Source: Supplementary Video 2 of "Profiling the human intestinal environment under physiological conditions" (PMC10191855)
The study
The authors developed a swallowable capsule that draws in up to 400 µl of gut contents through a one-way valve once its enteric coating dissolves at a set pH. Healthy volunteers swallowed capsules, which were recovered from stool, and the microorganisms, viruses, host proteins and bile acids inside were compared with those in stool.

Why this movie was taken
It is part of a check on the state of the microorganisms in a recovered capsule. Participant 1 swallowed a device designed to collect from the proximal intestine. An aliquot was removed under anaerobic conditions and placed on a 1% agarose pad with BHI medium, sealed against oxygen and kept at 37 °C. It is a mixed, unlabelled natural sample imaged by phase contrast in a single panel; there are no fluorescent markers. The field was deliberately chosen to contain one human epithelial cell. The printed clock runs from 00:00:00 to 03:58:00 (h:min:s), 120 frames, about 2 min apart. Scale bar 10 µm. Another video shows fresh stool for comparison.

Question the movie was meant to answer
Are the microorganisms in the recovered sample viable, that is, do any cells grow on the pad, how many, and what shapes do they have?

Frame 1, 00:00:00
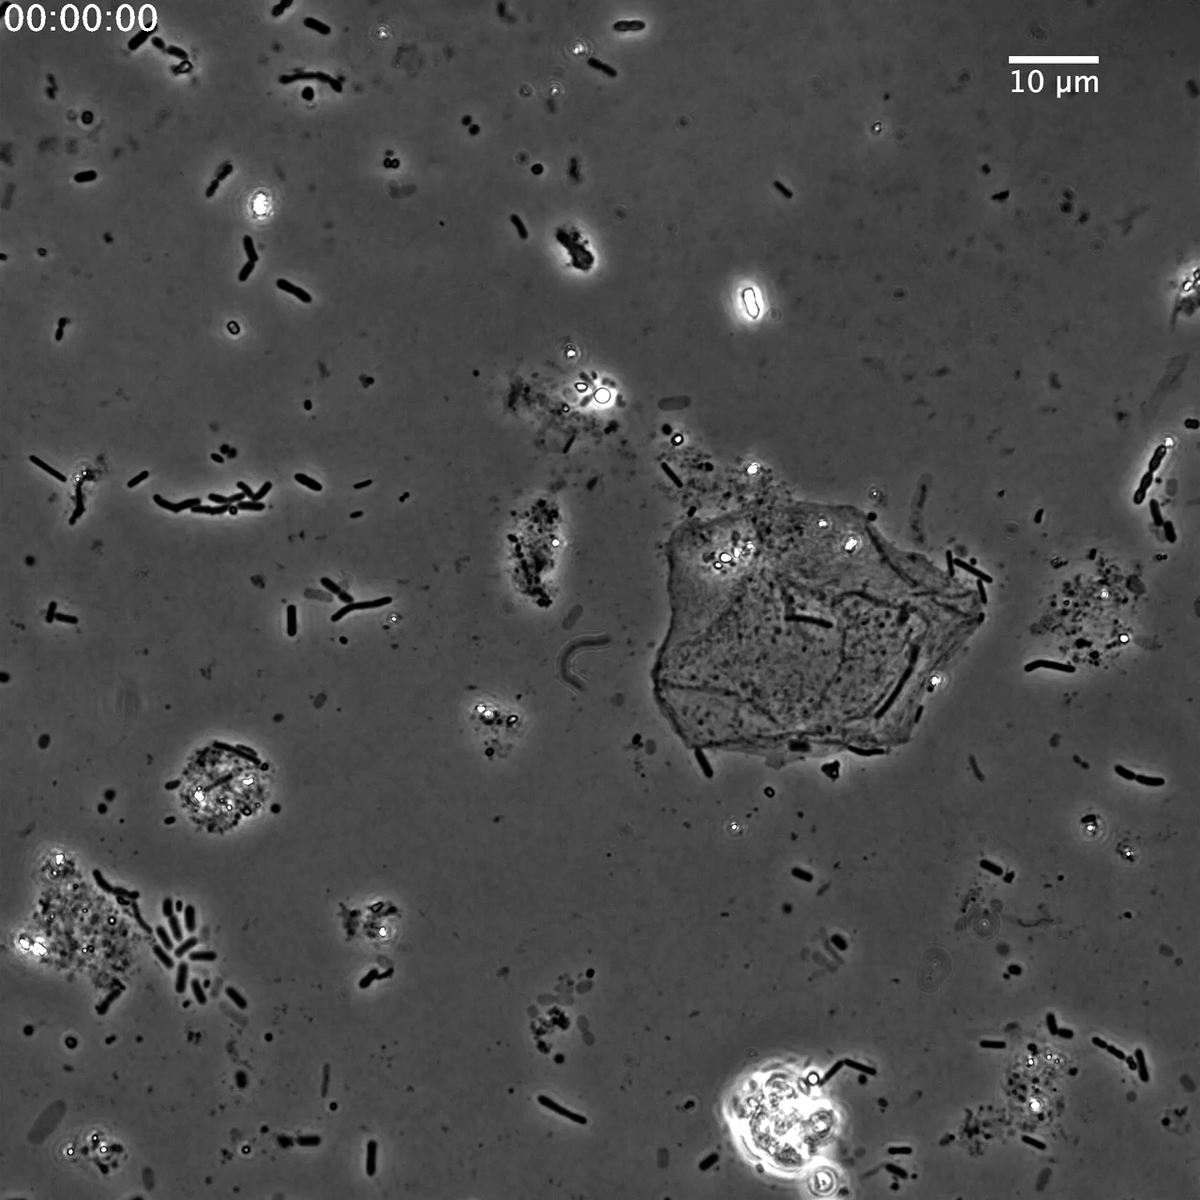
The system is a mixed gut community drawn into a capsule, now trapped between agarose and glass with rich BHI medium, warmth and no oxygen. A viable bacterium here should take up nutrients, elongate, divide and pile its daughters into a microcolony beside it. The film therefore tests which cells can resume growth. A cell that stays still may be dead, but it may also be dormant or unable to grow in BHI.

At time zero, many cells look structurally intact: short and long rods, chains, and small round or paired cells are phase-dark, as expected of dense cytoplasm held inside an intact envelope. Several rods are constricted or joined end to end, so they had probably been dividing before mounting. Other rods are grey ghosts that have probably lost much of their cytoplasm, although some may lie out of focus. The grey curved thread beside the epithelial cell should not be counted among them without further evidence: its evenly ringed outline differs from the other pale cells, so it may be dirt in the light path. Bright refractile bodies could be spores, lipid or food particles.

The human cell is a shed, folded sheet about 35 µm across, with rods lying on or against it. Its flat, polygonal form suggests squamous rather than columnar intestinal epithelium, perhaps swallowed from the mouth or oesophagus. Darkness alone does not prove viability, and one frame cannot show growth.

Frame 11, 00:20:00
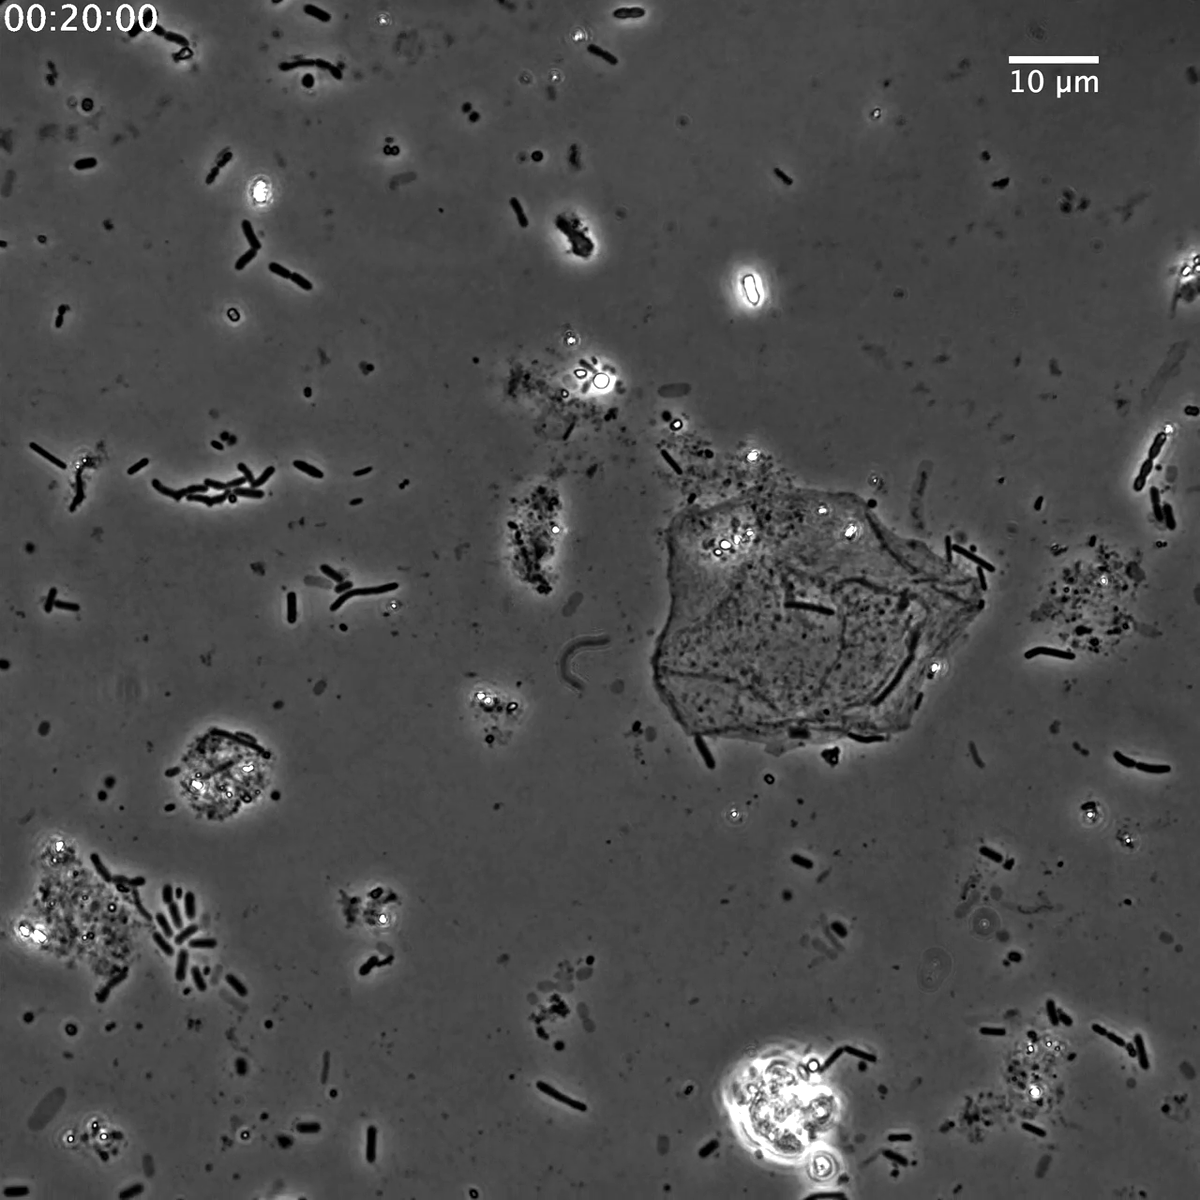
A subset of the rods has already resumed growth, so at least some bacteria survived the capsule and its passage into stool. The clearest is the rod beside the V-shaped pair, above the long chain. It lengthens by roughly a fifth, from about 4.5 to 5.5 µm, and a notch at its middle, visible by about 10 min, deepens. It is probably building a septum, although phase contrast cannot show whether the daughters' cytoplasm is already separate. The joined rods to the right of the epithelial cell and the bent rod to its left also lengthen slightly.

Growth this soon suggests that these cells had little lag and kept ribosomes and envelope-building machinery ready to use BHI. Many other dark rods and most small round cells show no clear change, which 20 min is too short to interpret. The ghost rods and the human cell are unchanged. The curved thread beside the human cell is not a bacterium: it keeps its place while all the cells, ghosts included, drift together, so it is dirt in the light path and says nothing about viability. No microcolony has formed yet.

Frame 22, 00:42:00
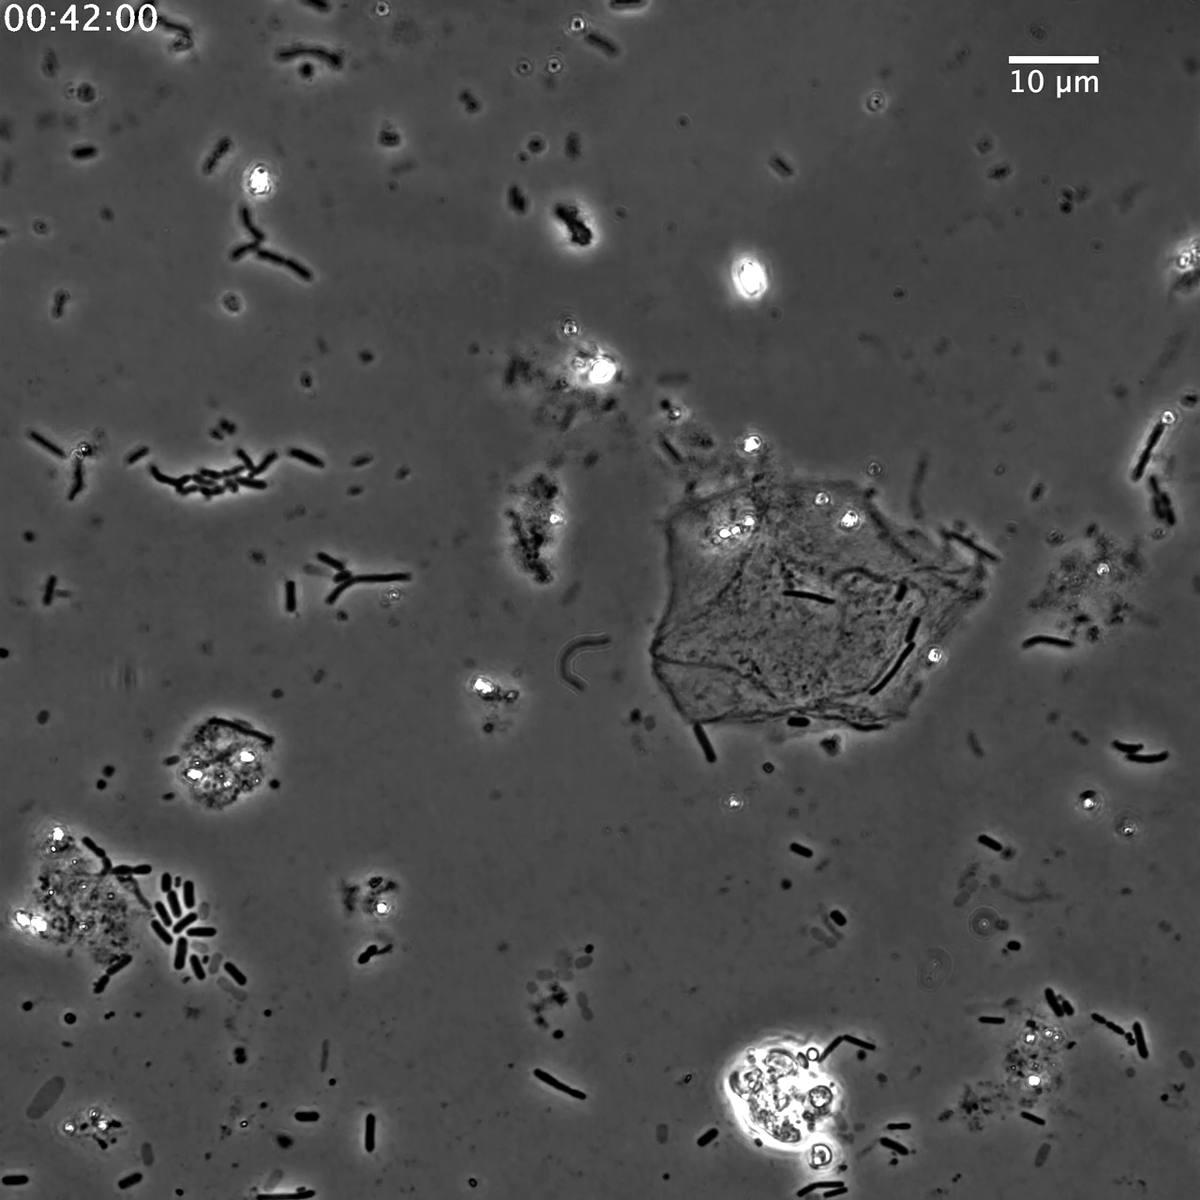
The growing minority is now moving from elongation to separating daughters. The joined rods to the right of the epithelial cell have parted, and their daughters lie offset with overlapping ends, so the last wall holding them together has given way. A rod well above and left of the epithelial cell changes faster: straight at 24 min, it is two short offset pieces by 28 min. Probably the septum was complete and the connecting wall snapped, letting growth pressure slide the daughters sideways.

The notched rod near the V-shaped pair reaches about 7 µm and now meets that pair, while the bent rod left of the epithelial cell lengthens from roughly 8 to 10 µm with a sharper bend. If growth is exponential, both would double in about an hour.

Viability stays uneven: the isolated rod left of the large refractile body and the stubby rods crowded beside the lower-left debris barely lengthen, whereas the slender rods bordering that debris do grow. Defocus hides the fate of many upper cells.

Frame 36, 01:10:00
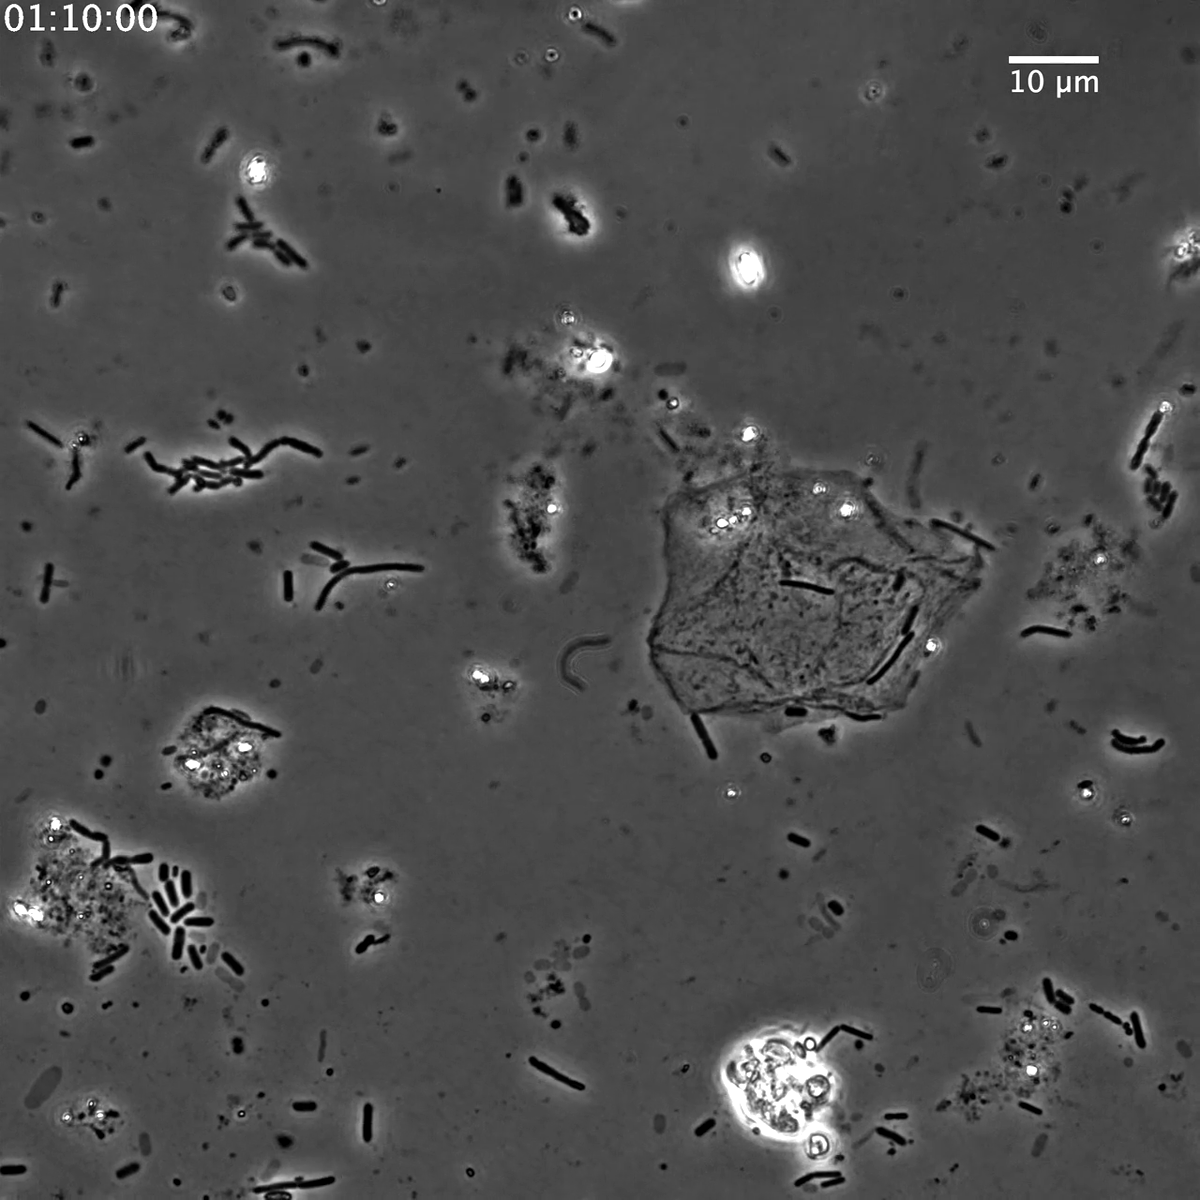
The fastest growers have now begun to form microcolonies, which shows that some lineages sustain growth and division. The V-shaped pair and its notched neighbour, near the upper-left refractile body, become a packed group of at least six short rods. The long rod breaks into offset pieces by about 46 min, and the daughters then slide side by side, probably as the last wall links yield and growth pushes them past one another.

The bent rod left of the epithelial cell follows a different pattern: it reaches about 14 µm without a visible break, in line with the estimated one-hour doubling. Its septation may lag behind elongation, or its daughters may remain joined. In the long chain, the end cell and a separate rod lengthen until they touch; this is contact, not fusion. The daughters to the right of the epithelial cell lengthen and nest together.

The contrast beside the lower-left debris is sharp. The slender rods at its edge lengthen and kink at their junctions, while the stubby rods next to them do not change. On the human cell, the rod at the centre gains less than 1 µm. Shared warmth and medium alone therefore do not decide who grows; species, injury or dormancy could. Uneven regrowth, with some cells starting late or never, is also known within a single starved Escherichia coli population (PMC8858994).

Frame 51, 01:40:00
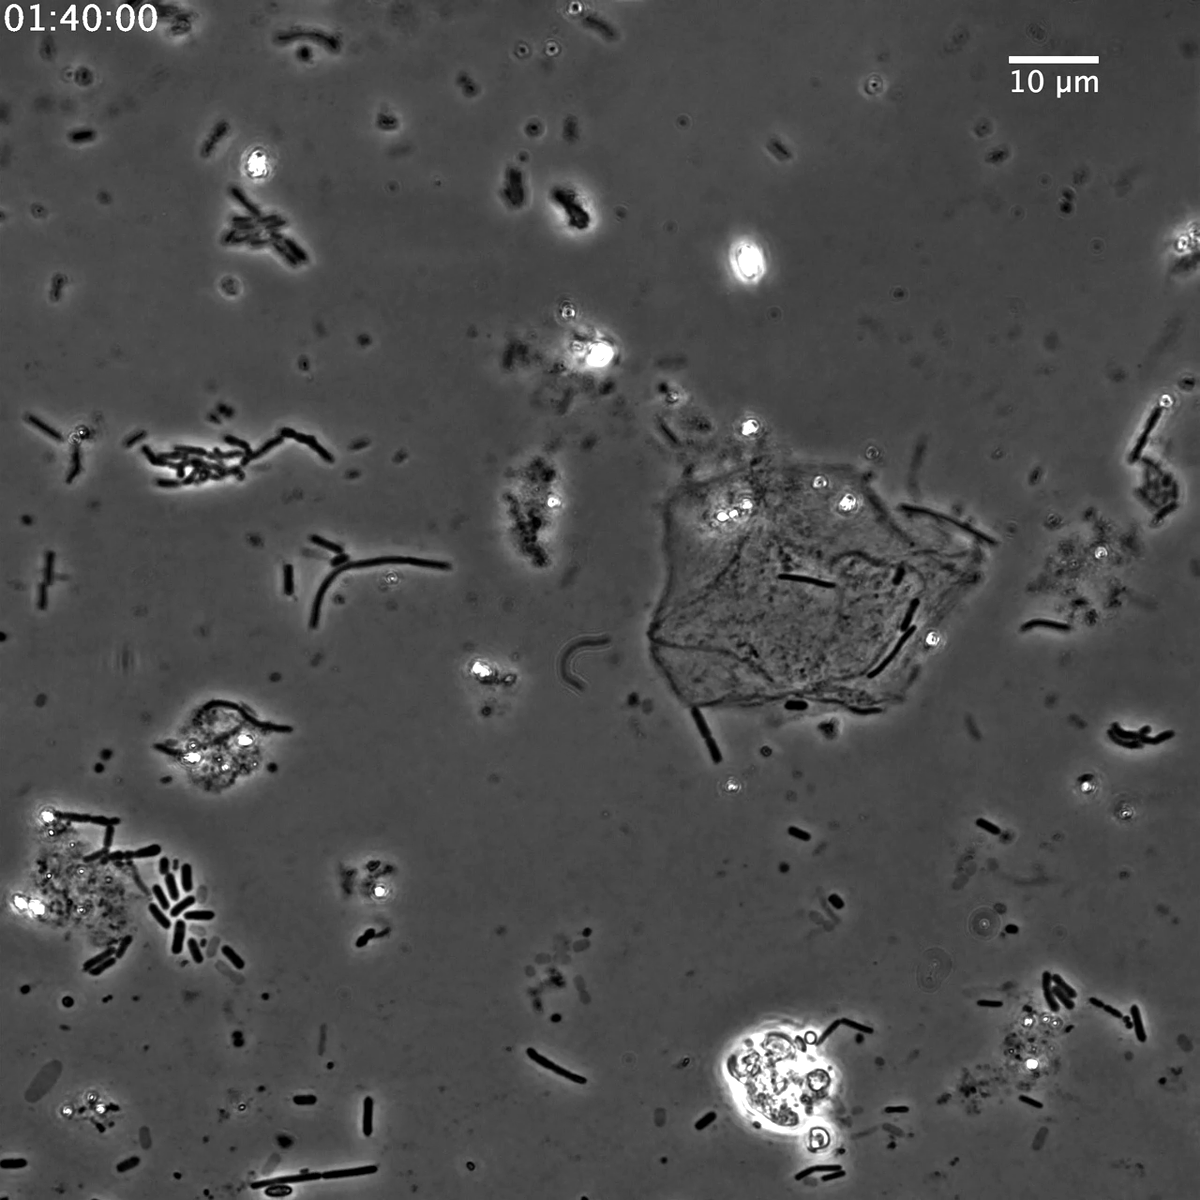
The population is splitting more sharply into growing and arrested cells. The bent rod left of the epithelial cell extends from about 14 to 20 µm, still without a visible break. Its steady, roughly one-hour doubling suggests that envelope synthesis, and presumably chromosome replication, continue while septation or daughter separation lags.

Other lineages divide as they grow. The nested daughters right of the epithelial cell become several short rods, so at least one more division has been completed there. The groups near the upper-left refractile body, in the long chain and at the right edge pack tightly; their paler cells need not be lysing, because crowding and slight defocus both weaken phase contrast.

More growers are now evident: a rod on the epithelial cell's upper-right edge reaches about 11 µm from 7.5, the rod at that cell's lower corner about 6.5 from 5, and the bottom-left rods 14 from 9. Slender rods bordering the lower-left debris also lengthen, and one of them now ends in a swollen, club-like tip. Their stubby neighbours remain static and dark. That contrast probably reflects different species or physiological states, not local nutrients.

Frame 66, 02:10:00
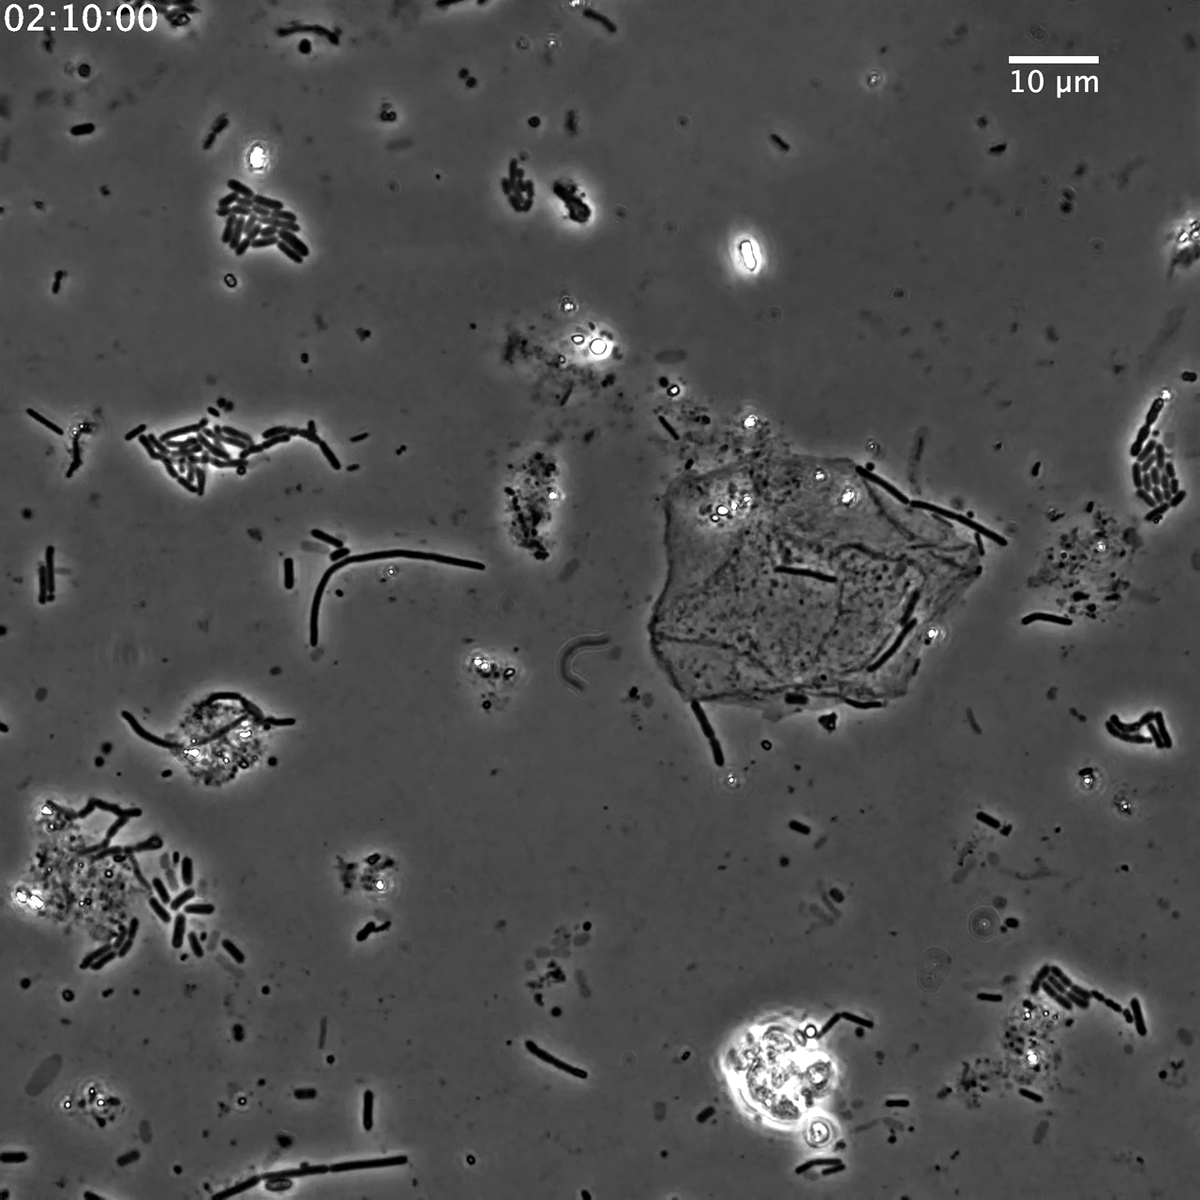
The fast-dividing lineages have become compact monolayer microcolonies, so the cells that recovered are sustaining repeated division. The group by the upper-left refractile body now holds roughly 20 short, uniformly dark rods, and the right-edge colony is similarly packed. A focus change at about 02:06 sharpens the view; since these cells look dense although more crowded, defocus rather than lysis explains most of their earlier paleness, and newly distinct small round cells are not evidence of growth.

The bent rod left of the epithelial cell reaches about 27 µm from 20, still without a clear break, and its doubling has lengthened to about 70 min. Chains extend faster. The one on the epithelial cell's upper-right edge grows from 11 to 19 µm, doubling in about 40 min, and the bottom-left chain from 14 to at least 22 µm. Both show joints, so they probably complete septa while their daughters stay attached. At the far left, end-to-end rods come to lie side by side, suggesting their link gave way.

Some arrested cells are failing. Two dark stubby rods beside the lower-left debris fade to grey outlines between about 01:48 and 02:02, and a short rod on the human cell follows by about 02:08. Neighbours a cell width away stay dark, so defocus is not the cause; they have probably lysed and lost cytoplasm without ever growing. The other stubby rods remain arrested.

